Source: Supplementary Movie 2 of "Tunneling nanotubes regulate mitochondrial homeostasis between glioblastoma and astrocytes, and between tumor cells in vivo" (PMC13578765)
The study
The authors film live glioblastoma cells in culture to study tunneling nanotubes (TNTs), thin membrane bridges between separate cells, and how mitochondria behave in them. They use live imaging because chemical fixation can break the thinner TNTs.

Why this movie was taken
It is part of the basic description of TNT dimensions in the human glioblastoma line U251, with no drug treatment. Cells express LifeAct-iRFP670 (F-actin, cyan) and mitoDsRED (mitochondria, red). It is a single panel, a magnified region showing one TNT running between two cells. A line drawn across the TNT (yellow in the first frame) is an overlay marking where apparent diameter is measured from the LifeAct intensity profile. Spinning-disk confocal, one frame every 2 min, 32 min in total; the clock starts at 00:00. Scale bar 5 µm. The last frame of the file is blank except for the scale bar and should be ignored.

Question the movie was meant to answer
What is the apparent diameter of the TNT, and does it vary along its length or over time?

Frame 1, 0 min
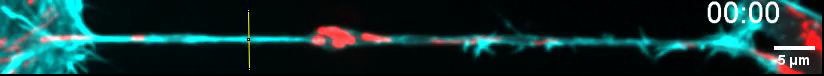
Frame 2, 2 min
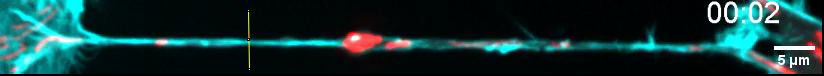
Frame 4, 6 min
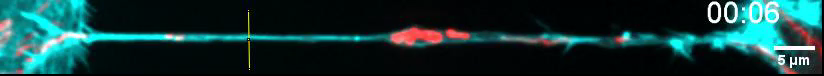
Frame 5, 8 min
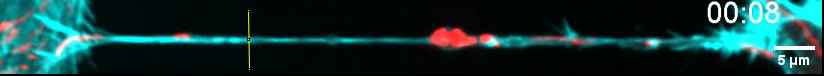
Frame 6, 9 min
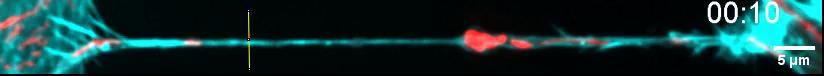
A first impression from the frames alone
Distal half behaves like a filopodium of the second cell undergoing retrograde flow. Seen: several side tufts and spikes travel toward the second cell at about the pace of the cluster, and successive tufts reach or merge with the foot. The longer oblique spikes often lean with their tips toward the first cell. No comparable spikes appear on the smooth proximal half. Established: in filopodia, barbed ends face the tip and actin flows back toward the cell that made the protrusion. Inference: the distal actin may have grown from the second cell, so cargo would ride its retrograde flow. The bridge could then be two protrusions joined end to end, or one protrusion from the second cell that reached the first. This would mean the cell receiving the mitochondria built the pulling machinery. Spikes could also lean simply because their bases are dragged forward.

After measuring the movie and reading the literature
Actin spikes drift toward the receiving cell
In one glioblastoma cell bridge, four followed actin spikes or tufts on the wide part ahead of a mitochondrial cluster all shift toward the second cell, but only about half keep the cluster's pace, and the movie cannot show which cell's actin it is or what moves it.

First, what could not be shown. The proposal needs three tests: which cell's actin fills each half, which way its filaments point, and whether actin moves independently of mitochondria. The first two cannot be run, because both cells carry one LifeAct colour and there is no polarity marker. The third was run and came out against: with mitochondria masked, the distal pattern moved toward the second cell in 4 of 7 pairs, and its peak (0.36) was below the distant-pair null (0.50). The unmasked result, 8 of 9 pairs and about 28 pixels per two minutes, is thus partly or wholly cargo.

What remains is seen in one bridge. Side spikes lie ahead of the cluster in 10 of 11 frames and are absent behind it in 17 of 17, at one threshold. All four features followed by hand end nearer the second cell, in 11 of 14 steps, but only two of four keep the cluster's pace; the conspicuous oblique spike makes about a quarter of it. Links across two minutes are uncertain, and off-axis correlation agreed in only 4 of 9 pairs. Upper spikes lean toward the first cell in 6 of 8 frames, lower ones in 4 of 8. The first reader was right on place and net direction, and overstated pace and lean.

Near the first cell, actin also drifts toward the second cell, at about the speed of the nearby mitochondrion, but this is 1 of 4 windows tested. It disfavours two protrusions with opposing flow without excluding them.

The tube is wider ahead of the cluster than behind in 10 of 10 measurable frames. A withdrawing process of the second cell would explain this and the direction of the spikes, and I put it first at about 35%. Against it, mitochondria may cause the width, the tube near the first cell is also rather wide, the foot could not be located, two spikes lag, and a cluster remnant stalls in frames 14-17. Retrograde flow, passive displacement by cargo, and hauling of the bridge all remain.

No other movie repeats the spikes (0 of 4 opened). In 2 of 2 two-colour movies acceptor actin occupies part or most of a bridge, so the first reader's premise is possible elsewhere. The source text reached does not discuss spikes or actin flow; its figures were unavailable. The nearest paper, on iTNTs from both cells, speculates on opposed polarity without motion. New is one moving example; its cause is untested. Two-colour LifeAct, a membrane marker and 5-10 s sampling would decide.

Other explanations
1. Retrograde flow in a filopodium of the second cell (first reader), about 20%. For: direction in 4 of 4 features; lean of upper spikes; recipient actin can occupy bridges (2 of 2 two-colour movies). Against: only 2 of 4 features keep the pace; masked on-axis flow failed its null; lower spikes show no lean.
2. Mitochondria moved by another engine, dilating the tube and displacing its actin, with spikes incidental: about 20%. For: masking removes the distal flow signal; dark LifeAct gaps accompany mitochondria. Against: spikes well ahead of the cluster also move.
3. Whole bridge hauled or stretched toward the second cell, about 15%. For: proximal mitochondrion 0.71 and cluster 1.54 µm/min in the same direction; left foot 96 to 124 px by frame 7. Against: foot returns to 103 in frame 8; in frames 14-17 the remnant stalls while the proximal mitochondrion advances 283 to 323 px.
4. Two protrusions end to end with opposing flow, about 10%. Against: proximal actin moves toward the second cell, but this rests on 1 of 4 windows, so it is disfavoured and not excluded.
5. Drift or compression as main cause: unlikely (below 5%), since features move at different speeds in one frame.

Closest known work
All opened as keyword passages, none in full.
Nearest: PMC6341166. Neuronal TNTs are bundles of iTNTs with tips from both cells; the authors could not address actin polarity and speculate that opposing iTNTs carry cargo in opposite directions. Same idea that either cell may build the carrying tube; it is static cryo-EM without spikes or motion.
PMC10711657: in pulled nanotubes, retrograde flow can outcompete tip polymerisation and move a bead toward the cell body. Same possible engine; no second cell or mitochondria.
PMC13578904: myosin II-independent actin retraction in pulled axonal nanotubes; another possible engine.
PMC13232226: mixed microtubule polarity suggests both cells contribute; not actin.
PMC13237313: review stating that iTNT actin polarity can be opposite.
Left as new: one live example of side spikes and tufts on a TNT drifting the same way as a mitochondrial cluster. The mechanism is not shown.

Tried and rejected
2D off-axis correlation: 4 of 9 pairs toward the second cell; not support. Masked distal on-axis correlation: crashed for lack of data; with a looser mask fell below its distant-pair null (0.36 vs 0.50). Three of four proximal windows uninformative. Right-foot tracking confused by spikes, so shortening was not measured. Movie 1 fixed-window kymograph lost the tube; refitted, but not mitochondria-masked. Lean not given a p value because few spikes supply most pixels. My first version called all the proximal actin moving and opposing protrusions ruled out; both are narrowed. It also called tuft C a lower tuft; corrected.

